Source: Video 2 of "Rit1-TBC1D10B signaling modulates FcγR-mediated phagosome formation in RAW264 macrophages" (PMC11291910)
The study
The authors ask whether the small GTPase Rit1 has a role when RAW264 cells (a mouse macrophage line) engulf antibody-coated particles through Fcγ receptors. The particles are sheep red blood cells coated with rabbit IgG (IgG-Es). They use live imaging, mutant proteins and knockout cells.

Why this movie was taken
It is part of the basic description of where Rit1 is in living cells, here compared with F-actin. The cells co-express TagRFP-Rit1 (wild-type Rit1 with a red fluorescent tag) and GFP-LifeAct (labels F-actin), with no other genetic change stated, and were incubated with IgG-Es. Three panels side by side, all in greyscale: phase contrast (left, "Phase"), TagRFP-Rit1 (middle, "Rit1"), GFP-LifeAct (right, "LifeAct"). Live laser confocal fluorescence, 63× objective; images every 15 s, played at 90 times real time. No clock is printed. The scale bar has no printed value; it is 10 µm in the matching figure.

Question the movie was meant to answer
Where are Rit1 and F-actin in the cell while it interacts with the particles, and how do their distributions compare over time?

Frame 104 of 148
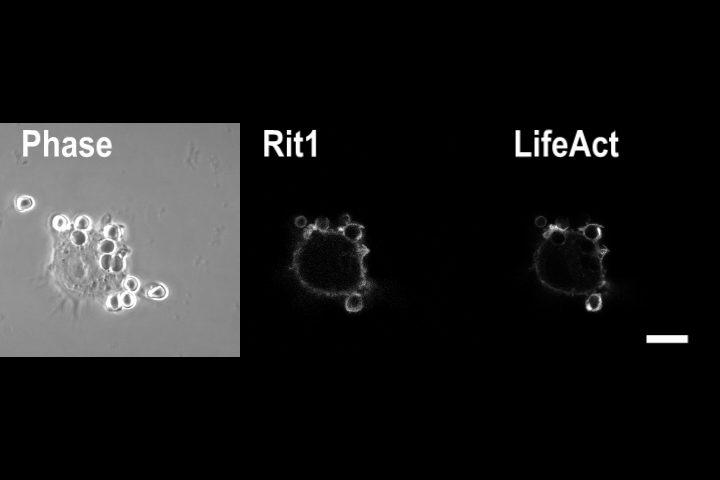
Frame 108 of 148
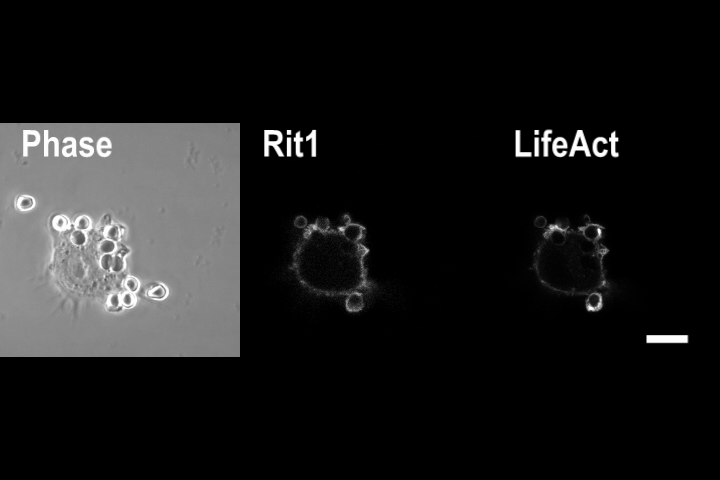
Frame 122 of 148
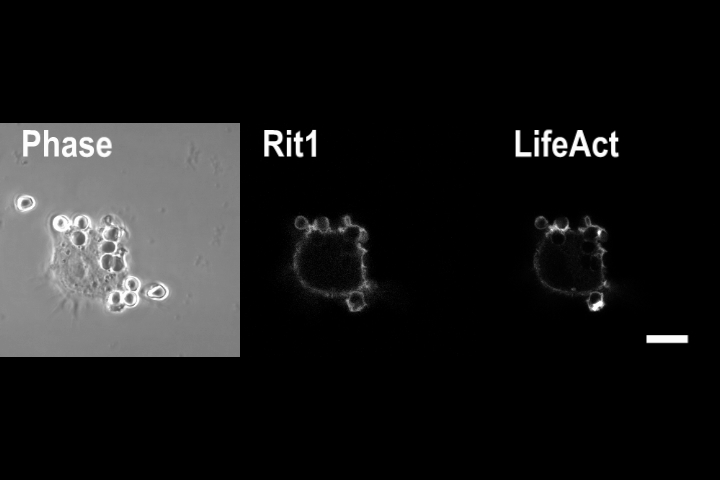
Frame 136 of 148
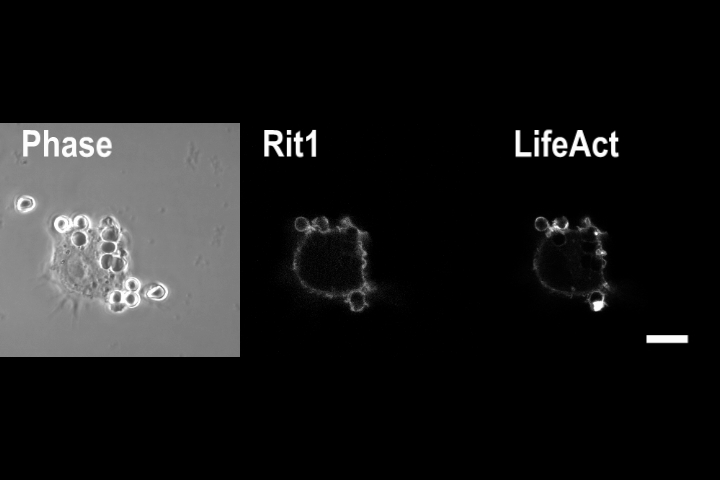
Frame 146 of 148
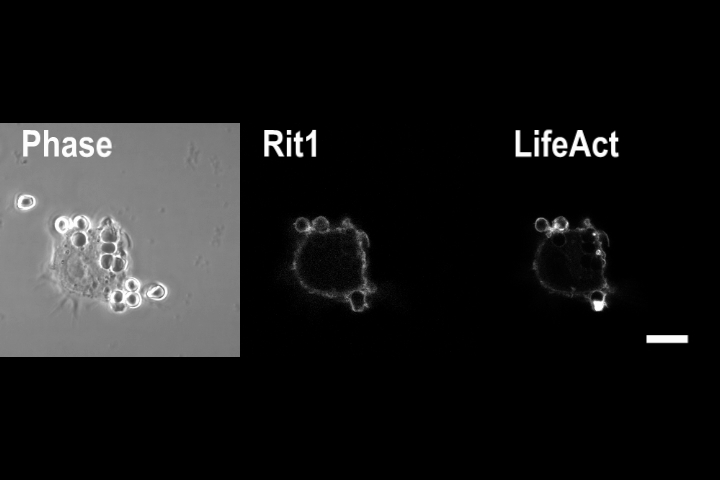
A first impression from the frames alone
A solid, Rit1-lined actin plug with a flat face against the particle persists instead of forming a thin closing rim. The frames show LifeAct condensing into the brightest mass of the movie. It fills a phase-dark body beyond the particle and has a sharp, flat boundary with it, while Rit1 outlines the structure without a matching mass. A closing phagosome normally has a narrow rim or ring that disassembles within a minute or so, but this plug keeps growing for over a minute without uptake. Inference: this could be a stalled closure where actin turnover fails, an actin-filled pseudopod that overshot the particle, or a bite on the red cell (trogocytosis). The flat face suggests the actin is pressing on the particle.

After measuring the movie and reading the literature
Actin block forms behind one wrapped red cell
Around one of four red cells followed on a single macrophage, the actin shifted from the cell-facing side, through a brief thin ring, to a solid block on the far side; a second red cell showed the same shift with only a thin crescent, and went in.

The plug is real, but it is one event: 1 of 4 red cells tracked on one macrophage. Whether the cup has closed, whether the actin turns over and whether it pushes cannot be tested here.

At the lower red cell, LifeAct builds into a solid block between frames 104 and 146. Only 32 of the 148 frames are distinct, so this is about 2 min. Its area reaches about 6.5 µm2, with 55 saturated pixels. The outer edge stays put while the particle-facing side retreats, thickening the block from 0.75 to 2.5 µm, and it matches a phase-dark body.

The first reading missed the history. A similar flat-faced mass first lay on the cell-facing side. It gave way to a thin ring for about 30 s, and only then did the far-side block grow. So it did not replace a thin ring. The actin balance went from +0.97 to -0.64. A second red cell, at upper right, also switched sides, making 2 of 4. It kept a thin crescent for about 3 min, which shrank as that red cell moved in. Persistence for minutes therefore does not prove a stall.

Rit1 follows the outer membrane but falls from 50 to 18 grey levels at the flat face once the edges are separable. Since the authors say Rit1 leaves after closure, closure is a reasonable inference, not an observation.

Several results go against a pushing block. The red cell moved out and back about 2 µm in image y, but over half the return came before the block. From the cell centre the excursion is about 1.3 µm, with no net inward progress while the block grew. Total LifeAct was flat as the mass changed sides, so redistribution is as likely as turnover. Stalled uptake remains a serious rival.

The best account is an oversized version of a known cap. In the nearest paper opened, PMC13142426, an actin ring becomes a cap after enclosure in the same cell line. PMC8585483 reports brief actin on an internalised bead. What may be new is the solid flat form, the earlier mass on the opposite side, and the uneven Rit1.

Fig 3 shows the plug at 8 min, unmarked. Figs 2 and 9 have no actin channel, the text passages read do not mention it, and the review history does not discuss it. The other two movies lack an actin label. A z-stack with an inside/outside stain, FRAP and longer recording would settle closure, turnover and fate.

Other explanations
1. Stalled closure or failed uptake (about 20%). For: plug still growing, no net radial progress during its growth. Against: a persistent crescent accompanied uptake in the one comparator. I withdraw my earlier argument that actin turnover is shown: total LifeAct around the red cell is flat while the mass moves (37,300 at u18, 37,000 at u21), so redistribution is equally possible. 
2. Actin-rich pseudopod or ruffle, or a cup rim seen face-on in one plane (about 15%). For: no z information, neighbour alongside. Against: fixed outer edge and growth towards the particle. 
3. Trogocytosis (about 3%). No neck or fragment seen in phase; no red-cell dye, so not excluded. 
4. Artefact (about 2%). Display saturation flattens brightness, but phase and Rit1 outline the same body; Rit1 stays about 20-35 under saturated LifeAct, against bleed-through. 
The first reader's 'instead of a thin rim' is wrong: a ring came first. 'Over a minute without uptake' holds, but does not by itself mean stalling.

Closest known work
PMC13142426 (nearest; passages opened): RAW 264.7 eating IgG beads; an actin ring persists through enclosure, then becomes a cap over the bead, thought to push the phagosome inward; also cites a post-closure actin burst in complement uptake. Same: cell line, receptor type, ring-then-cap order. Differs: deformable beads, 3D imaging, no Rit1. Left as new: a solid flat-faced block of this size after an equally flat mass on the cell side, and Rit1 missing from the particle-facing side (1 event). 
PMC8585483 (passages opened): actin teeth, constriction, partial eating, brief F-actin accumulation on an internalised bead. Same: FcγR actin mechanics. Differs: no solid mass switching sides in the passages read. 
PMC3029235 (not opened, search entry only): protrusive push for zymosan versus embrace of antibody targets. 
PMC5897098 (not opened, search entry only): actin cuff on unsealed Candida phagosomes.

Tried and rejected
Frame duplication handled by using 32 distinct images. Substrate drift is at most 0.2 px in y and 0.9 px in x. Circle fit checked by phase-only tracking, r=0.99 from u4; early images overlap a neighbour. 
Pushing: velocity versus polarity r=0.51 at zero lag, about 0.9 with movement leading by 4-6 images; radial distance unchanged during plug growth. Both speak against simple pushing at the lower red cell. At the upper-right one the crescent came before most of the inward movement: opposite order, one event each. 
Turnover: box total flat from u18 to u21, then rises to 52,200; not evidence of turnover. 
Polarity counts: the sectors include cell cortex and neighbouring actin, which inflates positive values, notably at upper right and in the top-left red cells before contact. 
Rit1 membrane at the flat face: looked for, not found late.

